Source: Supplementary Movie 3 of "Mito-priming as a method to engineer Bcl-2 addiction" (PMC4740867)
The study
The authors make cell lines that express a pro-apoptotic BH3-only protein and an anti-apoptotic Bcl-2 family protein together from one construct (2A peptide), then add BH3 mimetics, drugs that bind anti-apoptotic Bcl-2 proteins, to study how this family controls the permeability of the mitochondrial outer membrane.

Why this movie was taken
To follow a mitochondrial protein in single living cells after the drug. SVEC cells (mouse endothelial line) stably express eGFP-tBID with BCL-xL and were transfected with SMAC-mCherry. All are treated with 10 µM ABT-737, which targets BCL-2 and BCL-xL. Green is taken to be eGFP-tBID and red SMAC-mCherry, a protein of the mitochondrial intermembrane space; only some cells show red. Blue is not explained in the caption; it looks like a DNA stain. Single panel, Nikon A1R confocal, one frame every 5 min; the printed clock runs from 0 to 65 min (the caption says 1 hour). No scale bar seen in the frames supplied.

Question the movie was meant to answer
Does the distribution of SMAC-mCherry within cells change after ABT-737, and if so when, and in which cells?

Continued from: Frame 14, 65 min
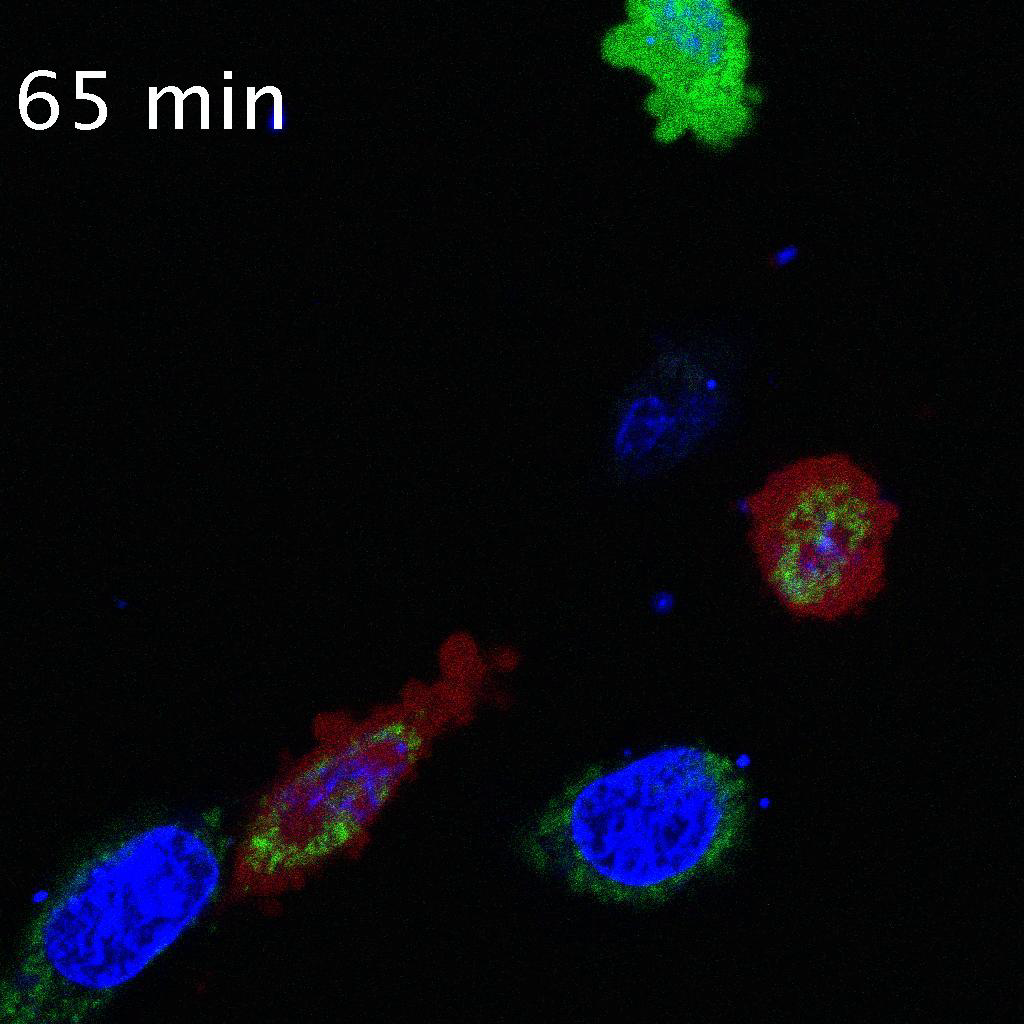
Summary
In these endothelial cells, BCL-xL restrains tBID, which can otherwise activate BAX and BAK to permeabilise the mitochondrial outer membrane. ABT-737 occupies BCL-xL's binding groove and probably frees this pathway, though neither BAX nor BAK is labelled. At 0 min, SMAC-mCherry is mainly mitochondrial in both transfected cells, with a faint haze in the cytoplasm and over the nuclei. Between 5 and 10 min most of it escapes into the cytosol, and by 15 min nearly all mitochondrial grains are gone, while tBID stays on the perinuclear network. One reporter cell puts out a first, transient bleb cluster at 5 min; strong contraction and blebbing of both follow between 15 and 20 min, consistent with caspase-driven actomyosin contraction. One loses its last long attachment and rounds up between 45 and 50 min; the other stays elongated, with a blebbing extension. Blebs keep turning over to 65 min, SMAC stays diffuse inside both cells, and neither nucleus clearly fragments. The SMAC-negative, tBID-positive cells do not bleb, but the one between the reporter cells loses more than a quarter of its area between 10 and 20 min and gathers its tBID around the nucleus. The pale-nucleus cell, with only a trace of tBID, recoils by 35 min and its nucleus crumples. The bright eGFP cell was already blebbing at 0 min.

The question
Yes, in both clearly SMAC-positive cells. SMAC-mCherry changes from mostly mitochondrial grains (0 and 5 min, with slight fading already at 5 min) to a mainly diffuse signal at 10 min, loses nearly all its grains by 15 min, and does not return by 65 min. The 0 and 20 min frames above show the two states; persistent tBID structures argue against simple loss of focus, and a nearly constant total SMAC signal to 10 min argues against bleaching. The movie answers clearly when and where SMAC moved in these two cells. It answers "which cells" only partly, because cells without the reporter cannot report release. Whether ABT-737 caused it is not settled here: there is no untreated control, and only two cells. The paper's other movies of this line are also all drug-treated; in the annexin V one, surface labelling climbs through 25 min and most cells retract between 25 and 40 min, so a fast response is not peculiar to SMAC-mCherry cells.

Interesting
Only the SMAC-mCherry cells newly bleb, and each holds two to three times the tBID signal of the neighbour between them. Higher tBID might prime them, or extra SMAC might speed execution by blocking XIAP. The retraction of two SMAC-negative cells, one with very little tBID, shows that tBID level alone does not decide who changes shape, unless they only recoiled as neighbours let go. Confidence is low with so few cells. Compare SMAC-mCherry with an XIAP-binding mutant across matched tBID levels, and score untransfected cells by cytochrome c immunostaining or a membrane-potential dye.

SMAC over both nuclei rises by about a third between 5 and 10 min, together with release, and a dark intranuclear spot in one excludes it, suggesting nuclear entry. A SMAC-mCherry dimer should pass nuclear pores slowly, but nuclear envelopes can leak very early in apoptosis, even to a 104 kDa reporter before mitochondrial permeabilisation [PMC7184752]; a faint haze over the nuclei at 0 min leaves that open here. Confidence is moderate, as out-of-focus cytosol could contribute. Test with z-stacks, an inert nuclear-excluded reporter and a caspase inhibitor.

Blebbing continues for about 50 min after release without clear nuclear fragmentation or SMAC loss. In the paper's SYTOX movie of drug-treated cells, dye uptake stays rare for about 4 h, so intact plasma membranes at 65 min fit. Cleaved ROCK1 is reported to drive both blebbing and nuclear disintegration [PMC11139034], so the nuclei may simply come later; I am confident of the delay within this window. Test with longer imaging, a caspase-3 reporter, and ROCK or caspase inhibition.

